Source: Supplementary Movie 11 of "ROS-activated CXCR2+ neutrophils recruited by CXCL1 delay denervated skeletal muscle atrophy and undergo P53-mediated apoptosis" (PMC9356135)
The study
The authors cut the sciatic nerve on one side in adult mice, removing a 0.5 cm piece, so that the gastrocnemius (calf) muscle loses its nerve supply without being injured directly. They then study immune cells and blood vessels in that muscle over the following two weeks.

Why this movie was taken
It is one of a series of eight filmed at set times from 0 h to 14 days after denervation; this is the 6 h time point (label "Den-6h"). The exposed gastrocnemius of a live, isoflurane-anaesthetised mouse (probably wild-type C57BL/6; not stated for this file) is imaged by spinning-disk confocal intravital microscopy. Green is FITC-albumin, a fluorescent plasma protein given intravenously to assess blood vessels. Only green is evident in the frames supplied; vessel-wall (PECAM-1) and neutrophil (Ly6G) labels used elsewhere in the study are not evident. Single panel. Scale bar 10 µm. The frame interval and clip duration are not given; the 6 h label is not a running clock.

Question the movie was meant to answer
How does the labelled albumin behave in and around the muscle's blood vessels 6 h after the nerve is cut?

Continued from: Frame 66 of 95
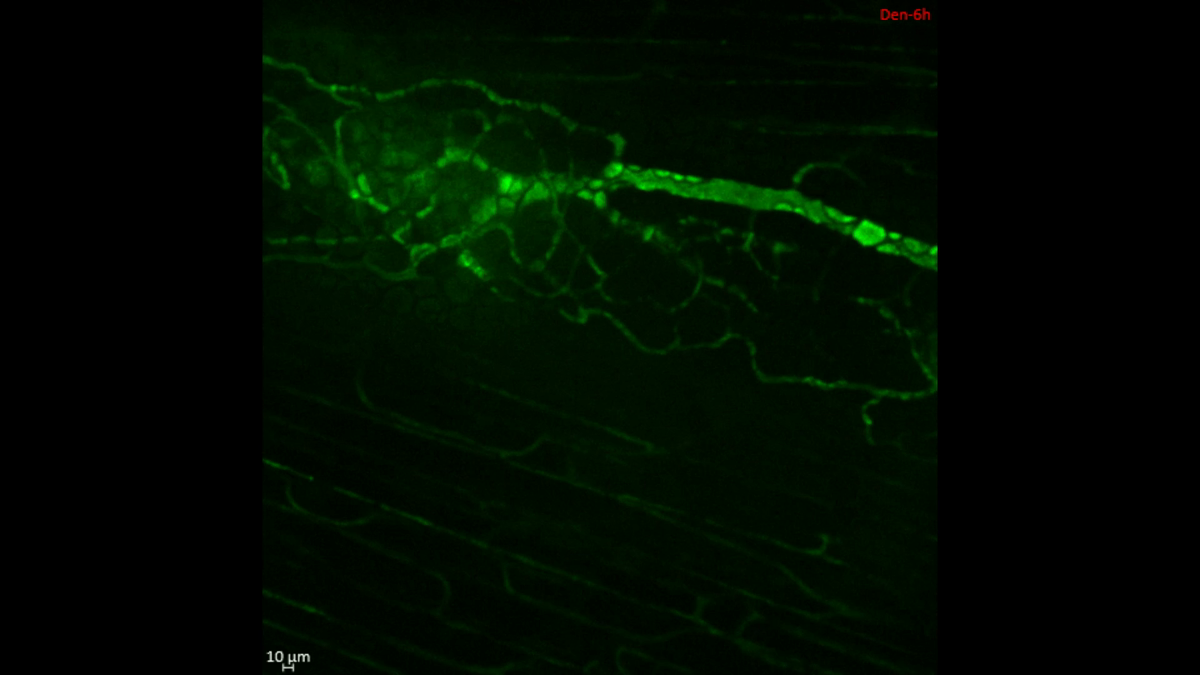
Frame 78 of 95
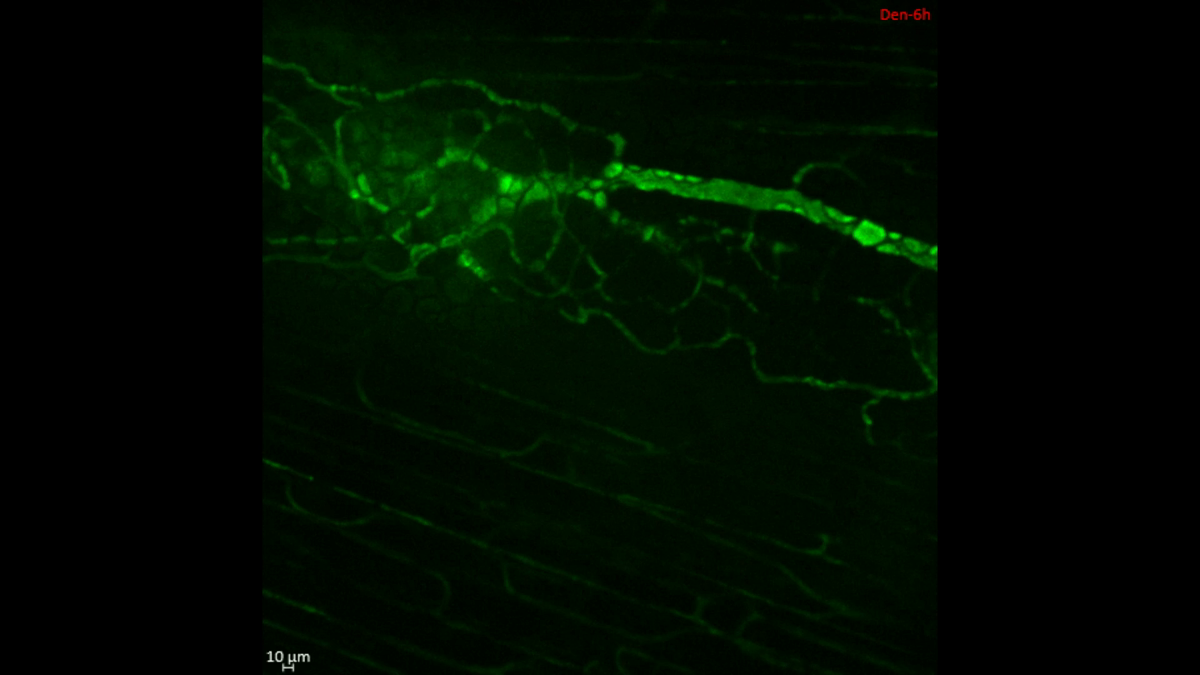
The muscle's vessels show no detectable change: FITC-albumin stays inside them, the haze does not spread, the fibres stay dark and the bright bodies beside the wider vessel do not move. The faint fibre capillaries also keep their frame 54 pattern, so this is probably still the same held image and adds no new test of leakage or immune-cell movement.

Sharpness within a single image gives a clue to flow that does not depend on the frame interval. Just below the branching region, a short bright segment about 30 µm long is crossed by narrow dark bands a few micrometres apart, which could be red cells stacked edge-on in plasma. The dashed capillary's gaps are also well defined. At 100 µm/s, a cell would smear over its own length in under 0.1 s, so such crisp edges suggest slow or stopped cells there, unless the exposure was very short. The banded segment could instead be a cell with uneven albumin uptake.

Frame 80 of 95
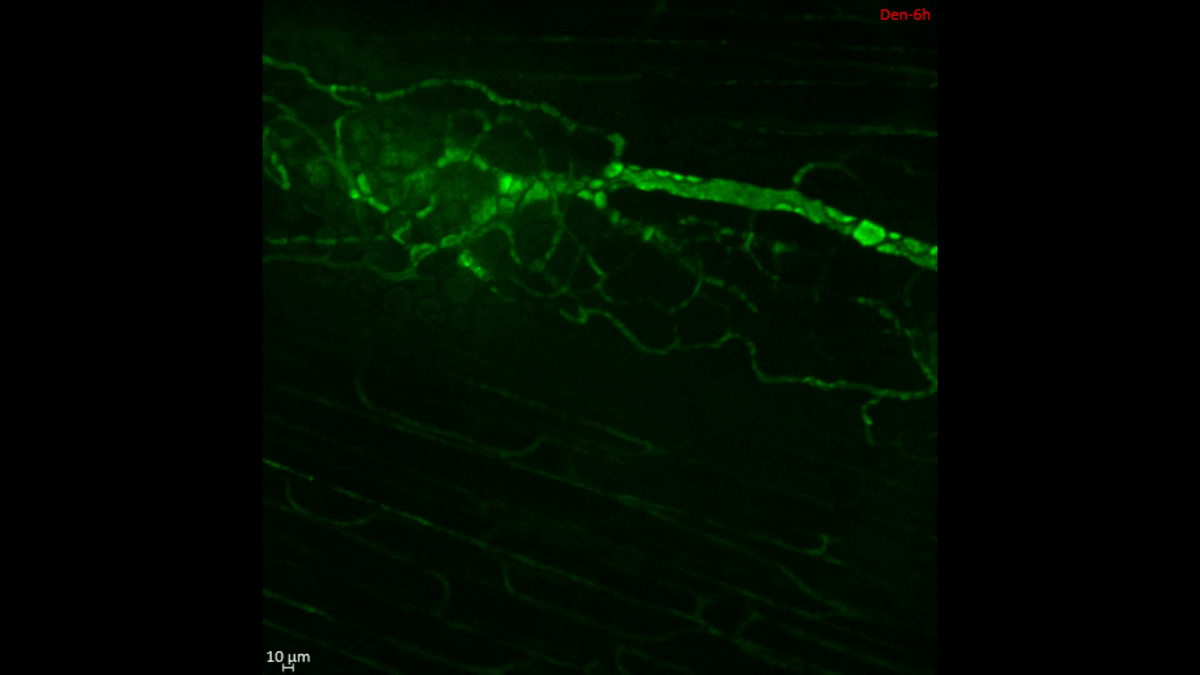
The muscle's vessels do nothing new over these two steps. The image that appeared at frame 54 is still held, so it adds no test of leakage, flow or immune-cell movement.

The fibre capillaries are much fainter than the connective-tissue vessels, although well-mixed plasma should carry a similar albumin concentration in both. They probably lie deeper or partly out of focus, and their narrow lumens hold less dye. A small leak among the fibres would therefore be harder to see than one near the wider vessel, so the dark fibres argue only against heavy leakage there. Depth also affects the roughly 20 µm gap in one fibre capillary: a stretch dipping out of focus could look empty, although it would usually fade gradually, whereas this plasma ends abruptly at a bright point. A plug of stalled cells remains a reasonable alternative.

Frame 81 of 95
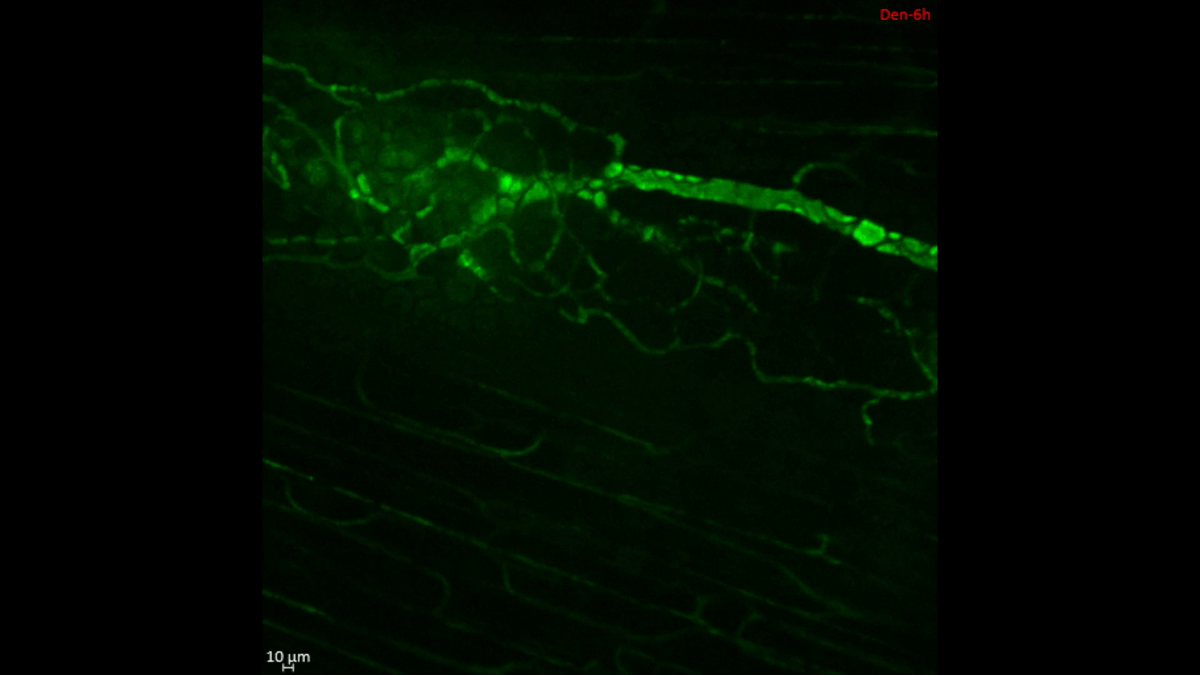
Plasma filling shifts in a capillary between the fibres and, at the same time, in the wider vessel, in the fourth fresh image. The hooked capillary below the hazy region carries about half as much signal again around its bend, while faint stretches leading to and from it fade. Red cells leaving the bend would let plasma replace them. A focus shift is less likely, because nearby fibre capillaries keep their brightness.

In the wider vessel, a dark notch about 6 µm wide now reaches roughly halfway across the lumen from one wall, where plasma was even before, and the shallow notch beside it, seen since frame 54, has filled. One unlabelled cell that moved about 7 µm along the wall could do both, perhaps a leukocyte; separate blood cells coming and going would look the same.

Fresh images have come every 27 frames. Across all four, the dashed capillary and most other beaded connective-tissue capillaries keep their gaps, so these cells are nearly stationary or the gaps are fixed features. The haze has not brightened and the bright perivascular bodies have not moved, which argues against rapid leakage, although the interval is unknown.

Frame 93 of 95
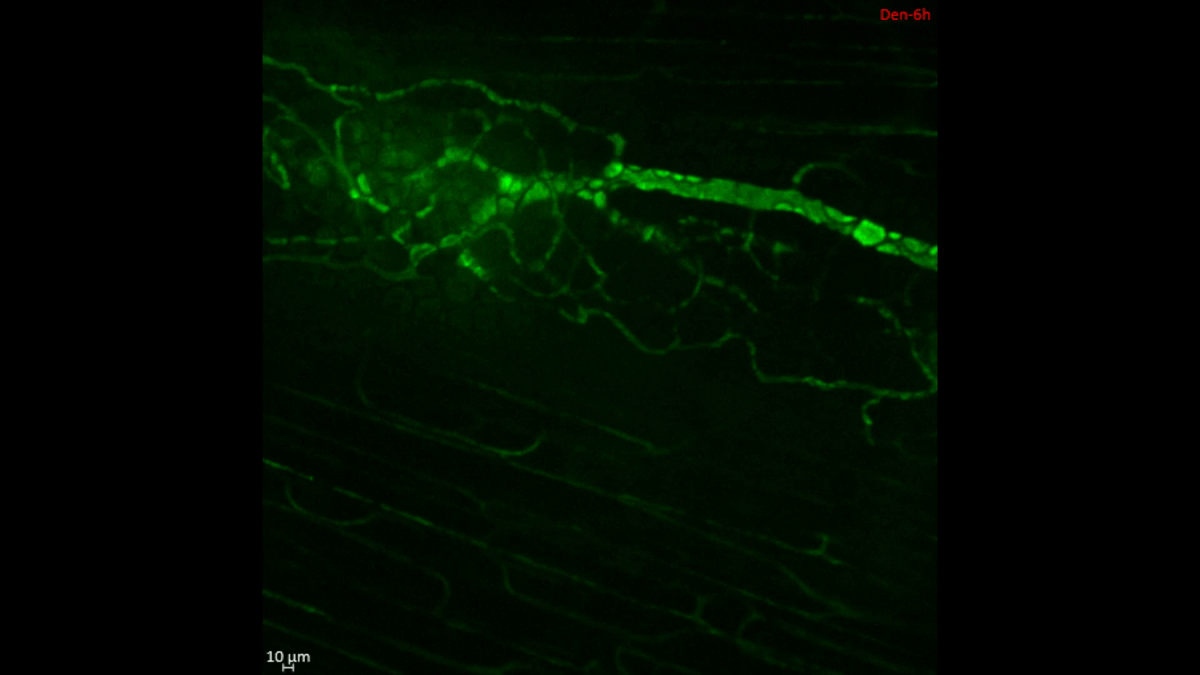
The muscle's vessels show no detectable change, because the image from frame 81 is still held: the hooked capillary keeps its new filling and the wider vessel keeps its dark notch, so neither can yet be seen to pass.

At 6 h, then, albumin fills vessels throughout the field, with a haze confined to the connective tissue around the branching region and no sign that it is growing. If that haze is escaped albumin, it left before filming began, and the nerve cut cannot be blamed from this movie alone. The companion 0 h movie, of another field at higher magnification, already shows diffuse signal around a wide vessel and bright cell-sized bodies beside rounded dark spaces. Such features therefore need no hours of denervation. Normal albumin uptake, out-of-focus plasma, autofluorescence or the surgery and exposure could produce them, but brightness cannot be compared between the two fields.

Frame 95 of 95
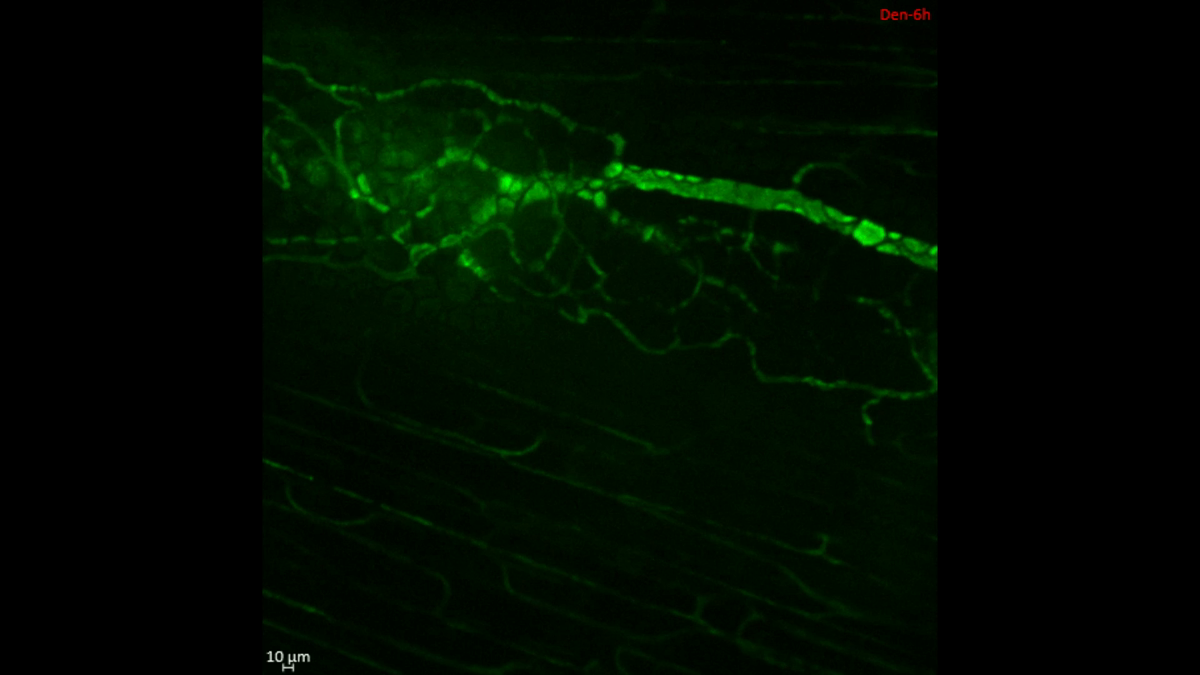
The muscle's vessels show no detectable change over these last steps, since the image from frame 81 is still held; it adds no new test of leakage or flow.

The wider vessel's edge leaves open where some of the albumin sits. Bright, flattened patches roughly 10–18 µm long lie in a row along it, each separated from the even lumen by a thin dark line. If that line is the unlabelled wall, the patches lie outside and could be perivascular cells that have taken up albumin, which would need only slow, ordinary passage across the endothelium. The line need not be the wall, however. Similar dark lines run between the angular bodies at the branching region, and in the companion 12 h movie they cross the full width of a plasma-filled vessel and divide it into blocks. The patches could then be plasma inside the vessel, partly masked by unlabelled strands or mural cells. Their greater brightness favours cells, but without a wall label their position cannot be settled.

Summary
Muscle endothelium normally keeps most albumin in plasma and lets a little cross to the tissue. Six hours after the nerve was cut, injected FITC-albumin fills the capillaries along the dark muscle fibres, a looping connective-tissue network and a wider vessel about 20 µm across, probably a venule. These vessels have therefore been open to the circulation since the dye was given. A haze surrounds the branching region, and bright cell-sized bodies border the wider vessel.

The movie holds only four images, changing at frames 27, 54 and 81, with an unknown interval. The haze stays within about 3%, the bright bodies do not move and vessel width is unchanged. Plasma filling does shift. A capillary at the haze's far side brightens at frame 27 and falls back at frame 54. A hooked capillary between fibres fills at frame 81. In the wider vessel, a dark cell-sized notch present at first is gone at frame 27, and another appears elsewhere at frame 81. Passing blood cells would explain these changes. Two specks appear in one image only and are probably noise. Most beaded connective-tissue capillaries, including the dashed one, keep their gaps throughout.

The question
The movie answers this partly. Six hours after denervation, albumin fills vessels that are open, and some plasma or cells move between images. Some signal may lie outside vessels, in the haze and in bodies along the wider vessel, but it does not grow, and there is no heavy leakage among the fibres. This argues against a rapid leak during filming. It cannot exclude a slow leak, a small one among the faint fibre capillaries, or one that happened earlier. The companion 0 h movie, of another field, already shows haze around a wide vessel and bright bodies, so such signal need not result from denervation. A quantitative comparison would need matched fields, uninjured muscle, a clock and a vessel-wall label.

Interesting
First, bright bodies line the wider vessel. The largest is nearly twice as bright as the lumen. They could be perivascular macrophages that have taken up albumin, or pockets of plasma between unlabelled strands, since dark lines divide a whole vessel into similar blocks in the 12 h movie. My confidence that they are cells is low to moderate. CD206 or F4/80 with PECAM-1 labelling would test this, and imaging before dye injection would exclude autofluorescence.

Second, beaded gaps persist across most of the connective-tissue network while filling changes in a few vessels. In resting rat muscle about 87% of capillaries carry flowing red cells (PMC8087980), so stalling this widespread would be unusual; exposure or anaesthesia might cause it, or the gaps may be fixed narrowings or overlying strands. My confidence in stalling is low. Fast timed imaging with labelled red cells, in sham-operated mice too, would test it.

Third, the notches in the wider vessel could be leukocytes near the wall, one perhaps shifting about 7 µm between the last two images. My confidence is low to moderate that they are blood cells, and low that they are leukocytes. Ly6G labelling with a known frame interval would test this.

